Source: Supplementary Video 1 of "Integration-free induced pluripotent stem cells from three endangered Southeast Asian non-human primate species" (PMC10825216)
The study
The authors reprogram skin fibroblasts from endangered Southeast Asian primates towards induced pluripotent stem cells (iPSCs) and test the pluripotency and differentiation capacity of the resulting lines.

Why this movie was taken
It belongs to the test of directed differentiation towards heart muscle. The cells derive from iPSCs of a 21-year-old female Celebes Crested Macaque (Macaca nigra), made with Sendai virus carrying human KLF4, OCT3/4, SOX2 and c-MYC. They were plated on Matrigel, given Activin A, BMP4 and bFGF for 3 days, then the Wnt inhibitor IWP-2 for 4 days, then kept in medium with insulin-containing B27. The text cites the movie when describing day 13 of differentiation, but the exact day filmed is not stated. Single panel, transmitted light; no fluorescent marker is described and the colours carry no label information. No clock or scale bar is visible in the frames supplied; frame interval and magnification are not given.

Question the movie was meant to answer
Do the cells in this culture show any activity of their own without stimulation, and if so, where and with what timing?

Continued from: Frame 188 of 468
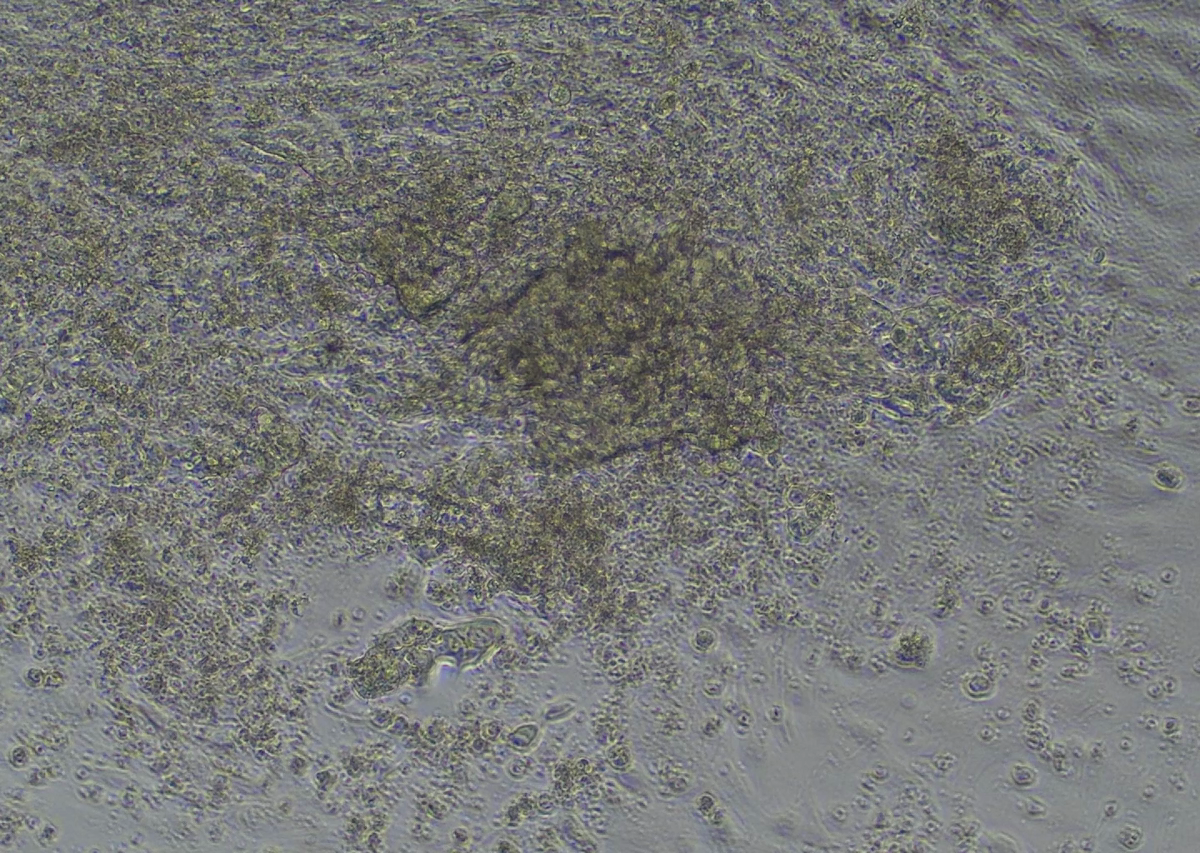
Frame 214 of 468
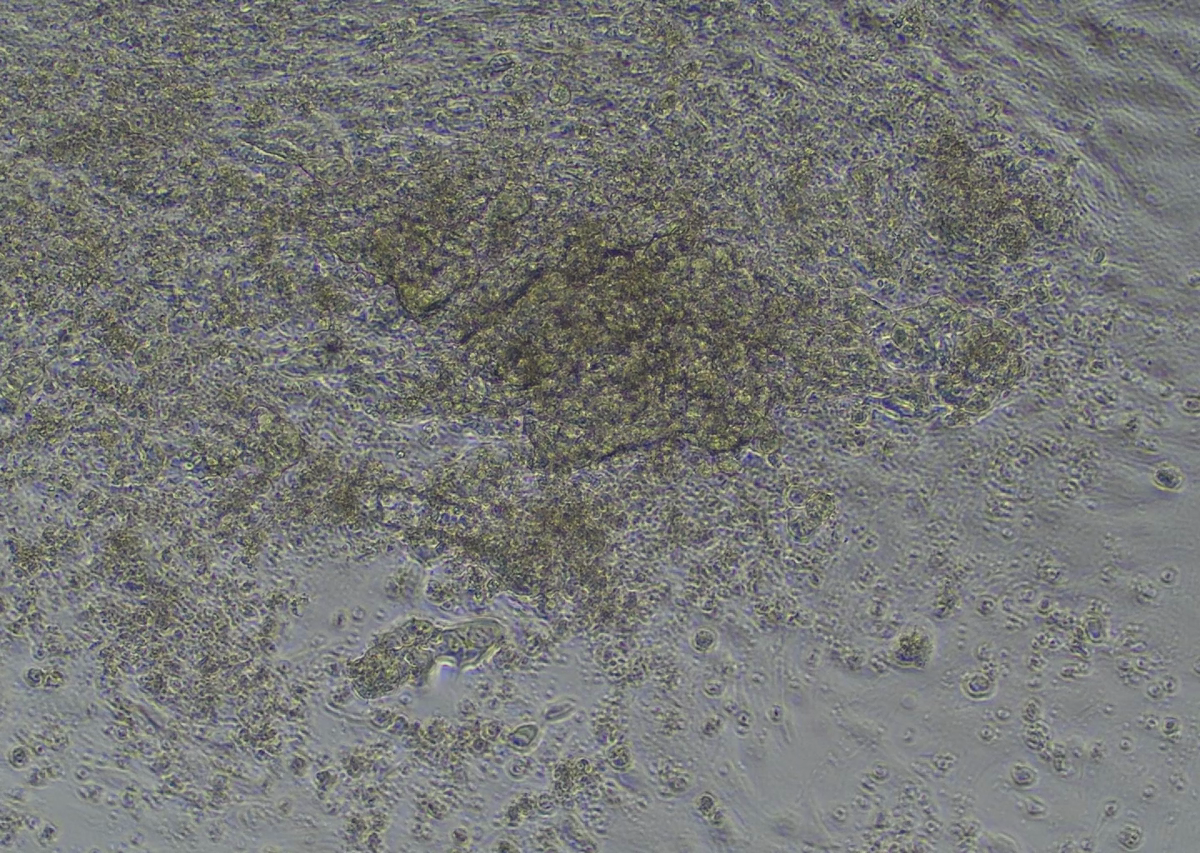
The aggregate completes its fourth contraction and returns to rest. The smeared texture at frame 188 probably records fast shortening, because by frame 192 the cell texture is crisp again while the centre is dark and compact and the upper folds are drawn into an arc. The tissue is still largely shortened at 197, lets go from about 198, is close to its resting shape by 201-202, and stays there through 214.

From onset to near-full relaxation takes about 13 frames, as in the earlier beats, so the length of the contraction stays steady while the interval between beats changes. At full shortening the tissue draws in toward a point within the aggregate: its upper part and both flanks move inward, and the upper part travels furthest. The lower border moves outward instead, roughly half as far as the upper part, so the tissue does not simply shrink evenly. Contractile cells may be concentrated near the centre, or the lower edge may be held differently.

The current rest has lasted about 13 frames, too short to show whether the quickening continues; another interval of about 39 frames would put the next onset near frame 227.

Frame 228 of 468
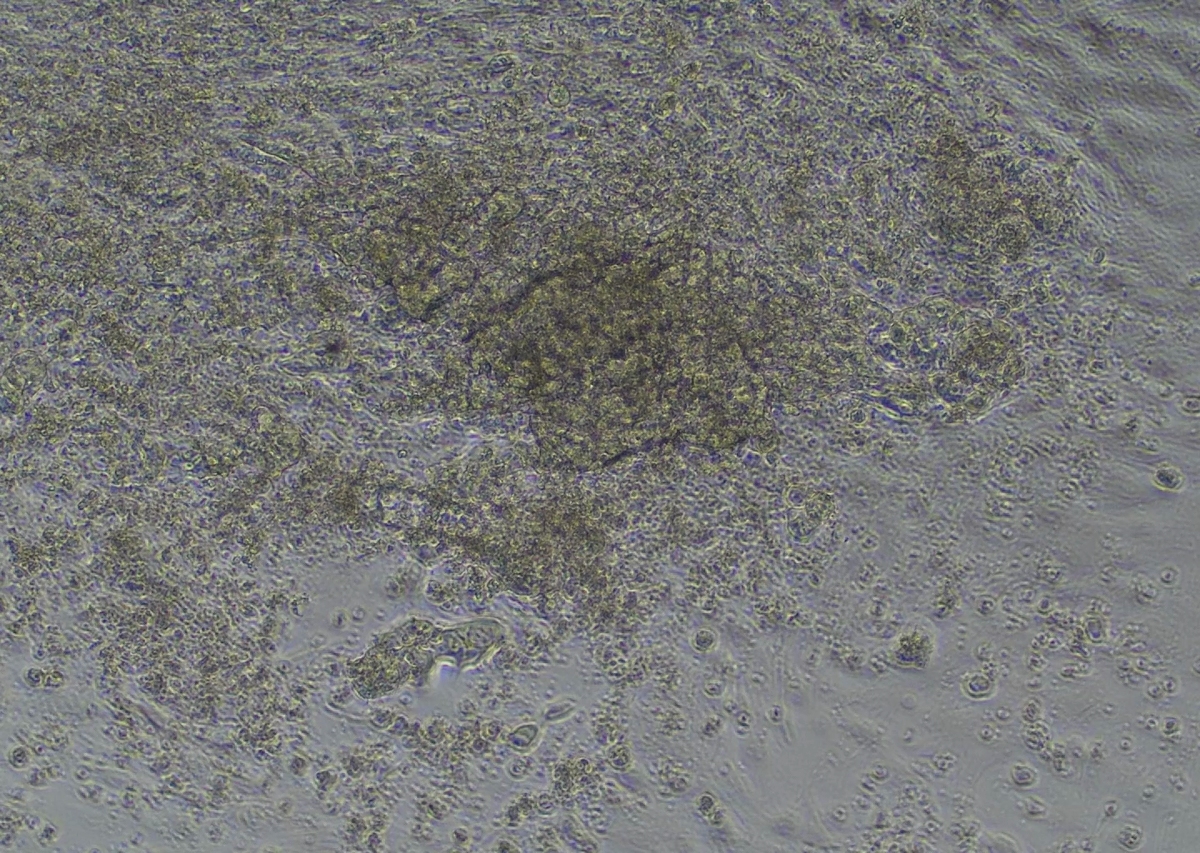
The aggregate fires a fifth time, close to the time the last interval predicted, so the quickening has levelled off for now. It rests through frame 224 and begins to shorten at 225. By 226 its texture has smeared and darkened, and by 228 its centre is dark and compact, with the upper folds drawn into an arc. The onset interval is about 37 frames, against 39 before, and the rest lasted about 24 frames, against 26, so the pacemaking cells probably return to threshold at a fairly steady rate.

The adjoining lobe's inner fold fades as the aggregate shortens, and the lobe darkens along with the aggregate, by roughly half as much. Darkening fits tissue that thickens, so the lobe may contract too or be squeezed, though tilt or defocus could also darken it. The strip between lobe and aggregate appears to stretch, as expected if two contracting regions pull on the tissue joining them.

The lower border shifts outward again but less than the upper part moves inward, and the loose cells do not move. Relaxation has not yet begun.

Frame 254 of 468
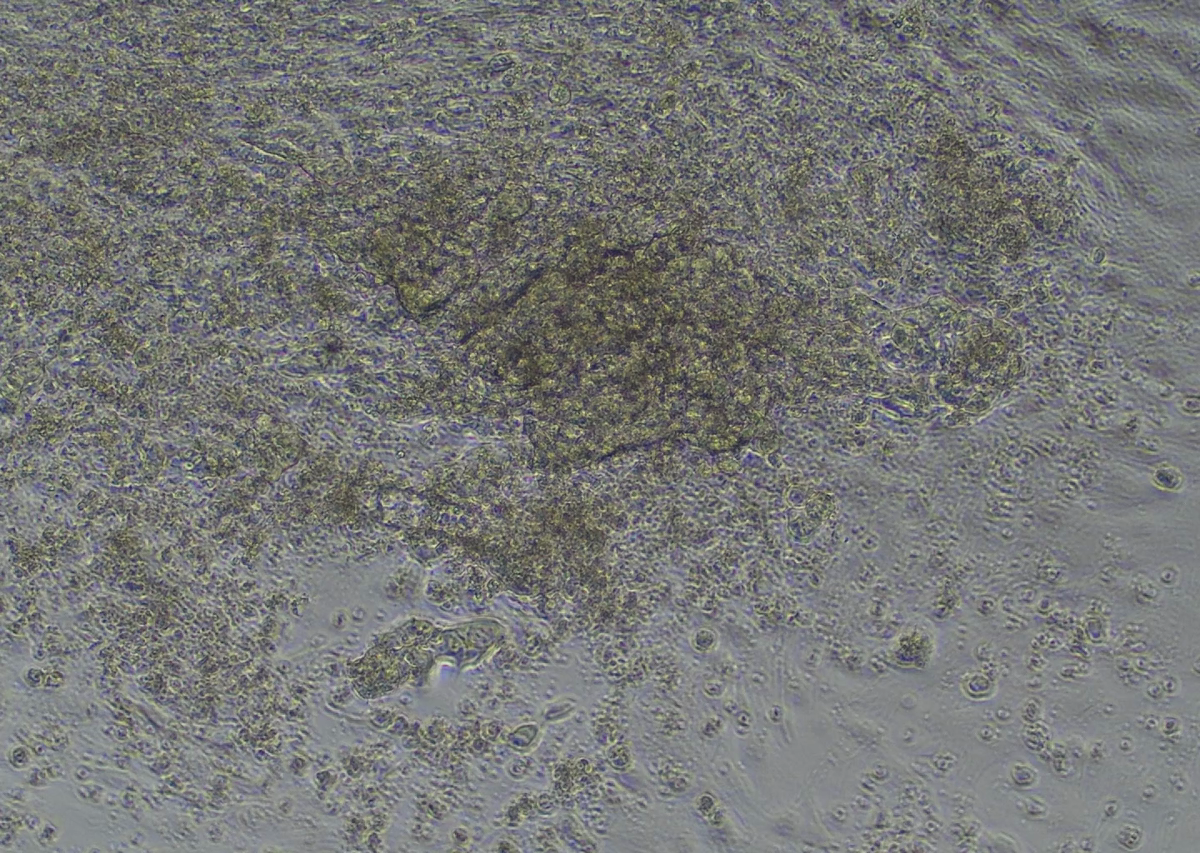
The aggregate completes its fifth contraction and returns to rest. It is still drawn up at frame 232, with a dark, compact centre. It lets go from about 235, is close to its resting shape by 238-239, and then holds that shape through 254. Onset to near-full relaxation takes about 13 frames, as in the beats before it, so contraction length has held steady across five beats. Calcium release and removal are probably consistent from beat to beat, although movement reports them only indirectly.

As the aggregate pales and spreads, the adjoining lobe pales slightly with it and its inner fold sharpens. The two regions change in the same direction and at nearly the same time, so their brightness gives no sign that the lobe is merely thinned by its neighbour's pull. It may contract with the aggregate, or be compressed by it.

No new beat has begun 29 frames after the last onset, so the earlier quickening has not continued sharply. If the latest intervals of 37-39 frames hold, the pacemaking cells should fire near frames 262-264.

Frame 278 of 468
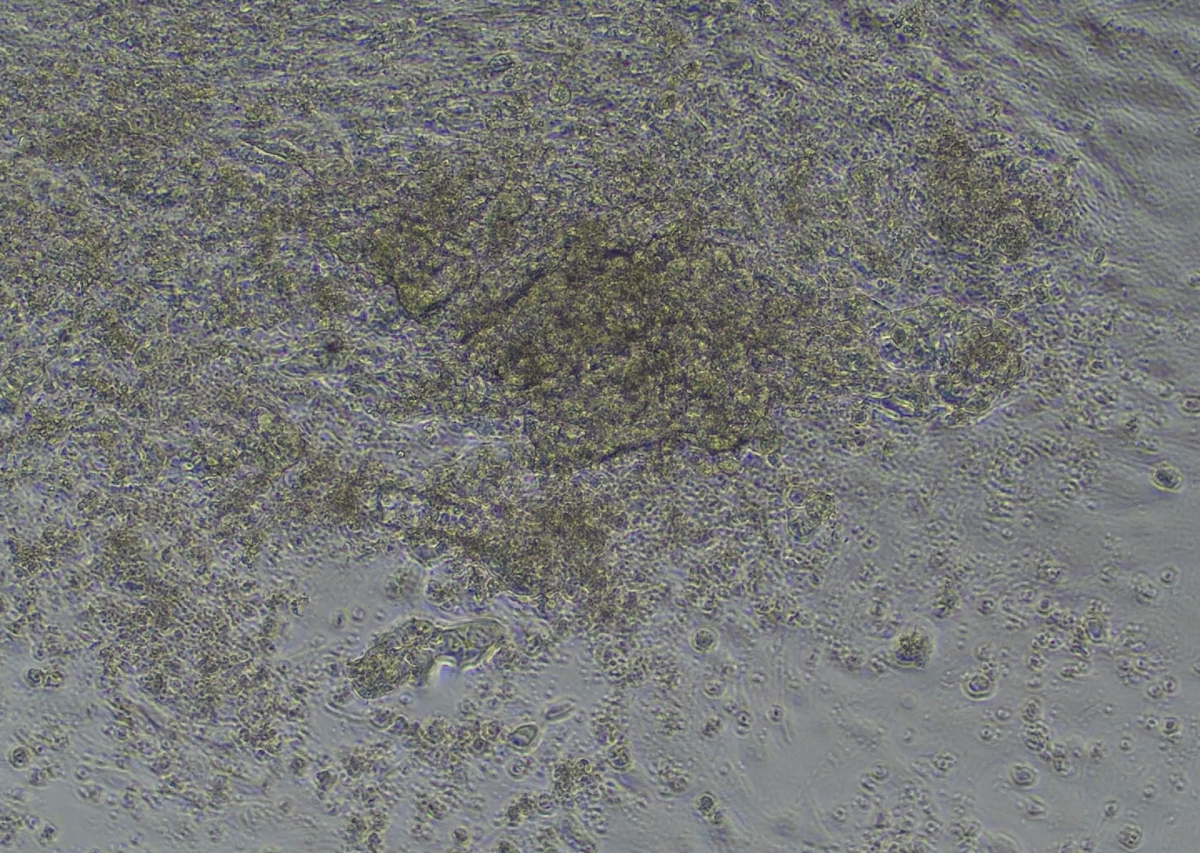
The aggregate fires a sixth time, almost as predicted, and is just finishing that contraction. It rests through frame 264, begins to shorten at 265, and by 267 its centre is dark and compact and its upper folds form a smooth arc. It holds that shape until about 274, lets go over the next three or four frames, and at 278 is nearly back at rest, so the slight darkening and faded inner fold of the lobe at 278 are the tail of relaxation. The loose cells stay put.

The onset interval is about 40 frames, after 39 and 37, so three cycles in a row have been nearly equal. The rest before this beat lasted about 27 frames and the contraction again about 13, with the usual full excursion. The pacemaking cells have therefore settled to a fairly steady rate after the early quickening, probably because slow depolarisation and calcium release now reach threshold after a similar time. In other iPSC-derived cardiomyocytes the rate still fluctuates from beat to beat (PMC6773847), so a steady run of three does not guarantee a fixed rhythm.

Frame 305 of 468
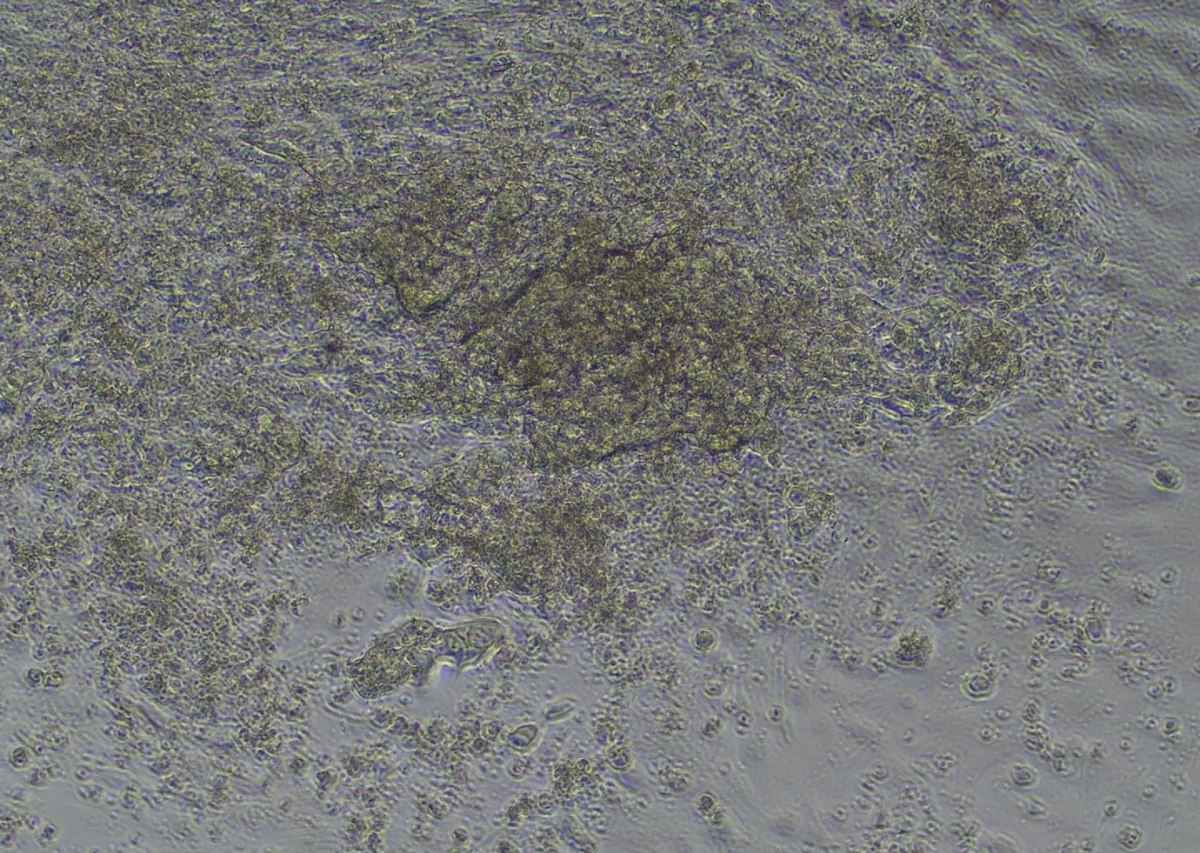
The aggregate finishes relaxing from its sixth contraction and then rests. By frame 281 its upper folds and the adjoining lobe's inner fold are distinct again, and it shows no movement from there through 305, with neither a partial twitch nor an extra beat. The loose cells also stay put.

The last onset was 40 frames ago, so the aggregate has now reached the length of the three preceding cycles (39, 37 and 40 frames) without firing. The pause, about 27 frames so far, equals the last one and remains far shorter than the first, at about 47. A slightly later threshold is therefore enough to explain it, probably because slow depolarisation or the next spontaneous calcium release is running a little late. The tissue's stillness gives no sign of a firing that failed to spread, although one too weak to deform it would be invisible without a calcium or voltage signal.

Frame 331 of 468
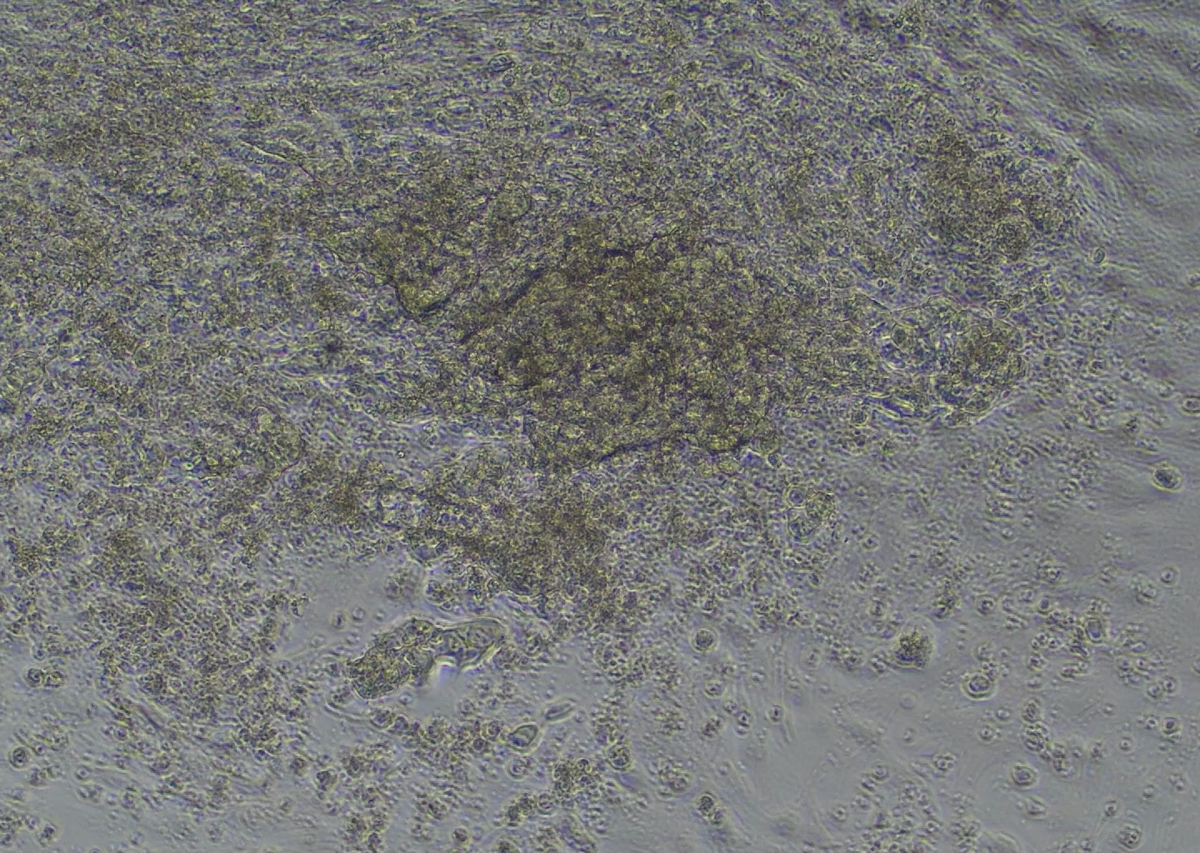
The aggregate fires a seventh time, ending a slightly longer pause. It rests through frame 308, begins to shorten at 309, and within two frames its interior has darkened and its upper folds have drawn into an arc. By 314 it is compact and the adjoining lobe's inner fold has faded. It is loosening at 318, lets go sharply between 319 and 320, and is back near its resting shape from 321 through 331, while the loose cells stay put.

This onset comes about 44 frames after the last, against 39, 37 and 40 for the previous three cycles. The longer cycle lies in the pause, about 31 frames, because the contraction takes about 12 frames and reaches the same excursion as before. The pacemaking step therefore probably varies more than the contraction it triggers.

The final release looks more abrupt than in other beats, taking one step where they need two or three. A missing video frame could produce that, so it is weak evidence for faster calcium removal.

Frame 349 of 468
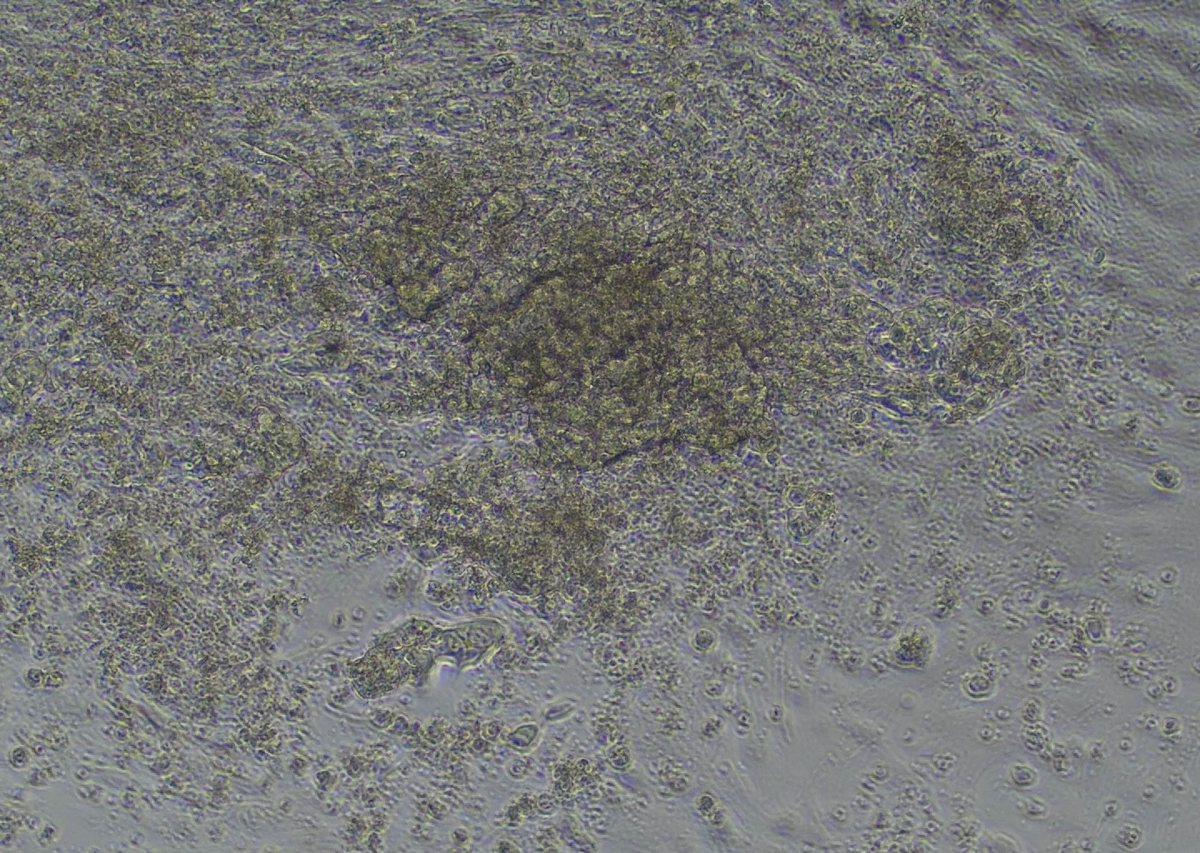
The aggregate fires an eighth time, after one of its shorter cycles. It rests through frame 342, begins to shorten at 343-344, and by 346 its interior is dark. By 349 the centre is compact, the upper folds form a smoother arc and the adjoining lobe's inner fold has faded. The loose cells stay put, and relaxation has not clearly begun.

This onset comes about 35 frames after the last one, against 44 before, and the rest before it lasted about 23 frames, against 31. So the pause has shortened as readily as it lengthened, and the rhythm is fluctuating around a typical cycle of roughly 40 frames without slowing steadily. In other iPSC-derived cardiomyocytes, coupled membrane and calcium clocks set the time to threshold (PMC13466060); small variations in either could account for this.

The tissue moves as far as in earlier beats and in the same pattern, with the largest inward movement in the upper part and a smaller, outward shift of the lower border. The same coupled mass is probably recruited each time.

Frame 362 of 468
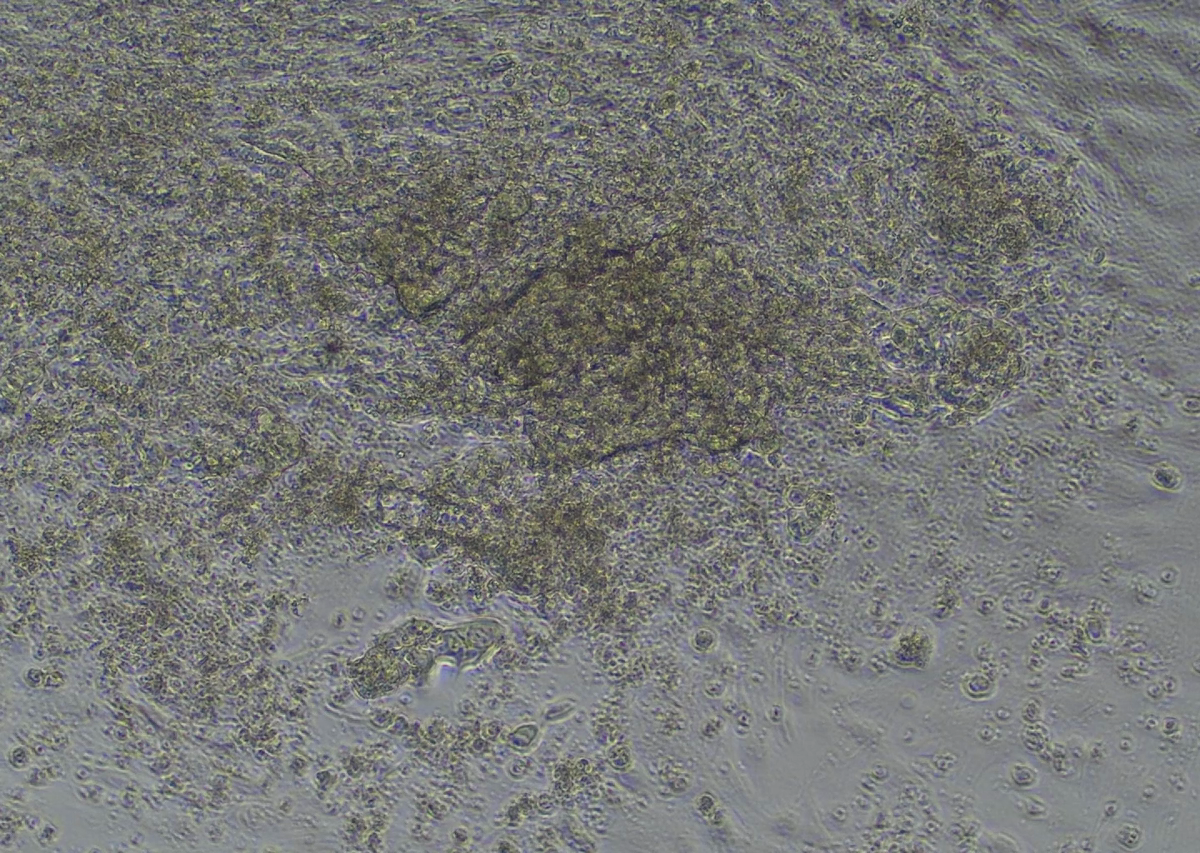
The aggregate relaxes from this contraction and returns to rest, without an extra beat. It is still compact and dark at frame 351, loosens at 353, and by 355-356 its upper folds and the adjoining lobe's fold are distinct again; it then holds that shape through 362. Onset to near-full relaxation takes about 12 frames, as in the previous beat, so calcium removal has not noticeably slowed.

Most of the visible release falls within about four frames, after the tissue has stayed shortened for several. The long contraction is therefore partly held shortening, as expected if calcium entry during an action potential plateau keeps the cross-bridges cycling until SERCA and sodium-calcium exchange win. The quick return probably also draws on elastic recoil, with the lobe and aggregate recovering at about the same time.

If the latest interval of about 35 frames repeats, the pacemaking cells should fire again near frame 379; a 40-frame cycle would put the onset near 384.

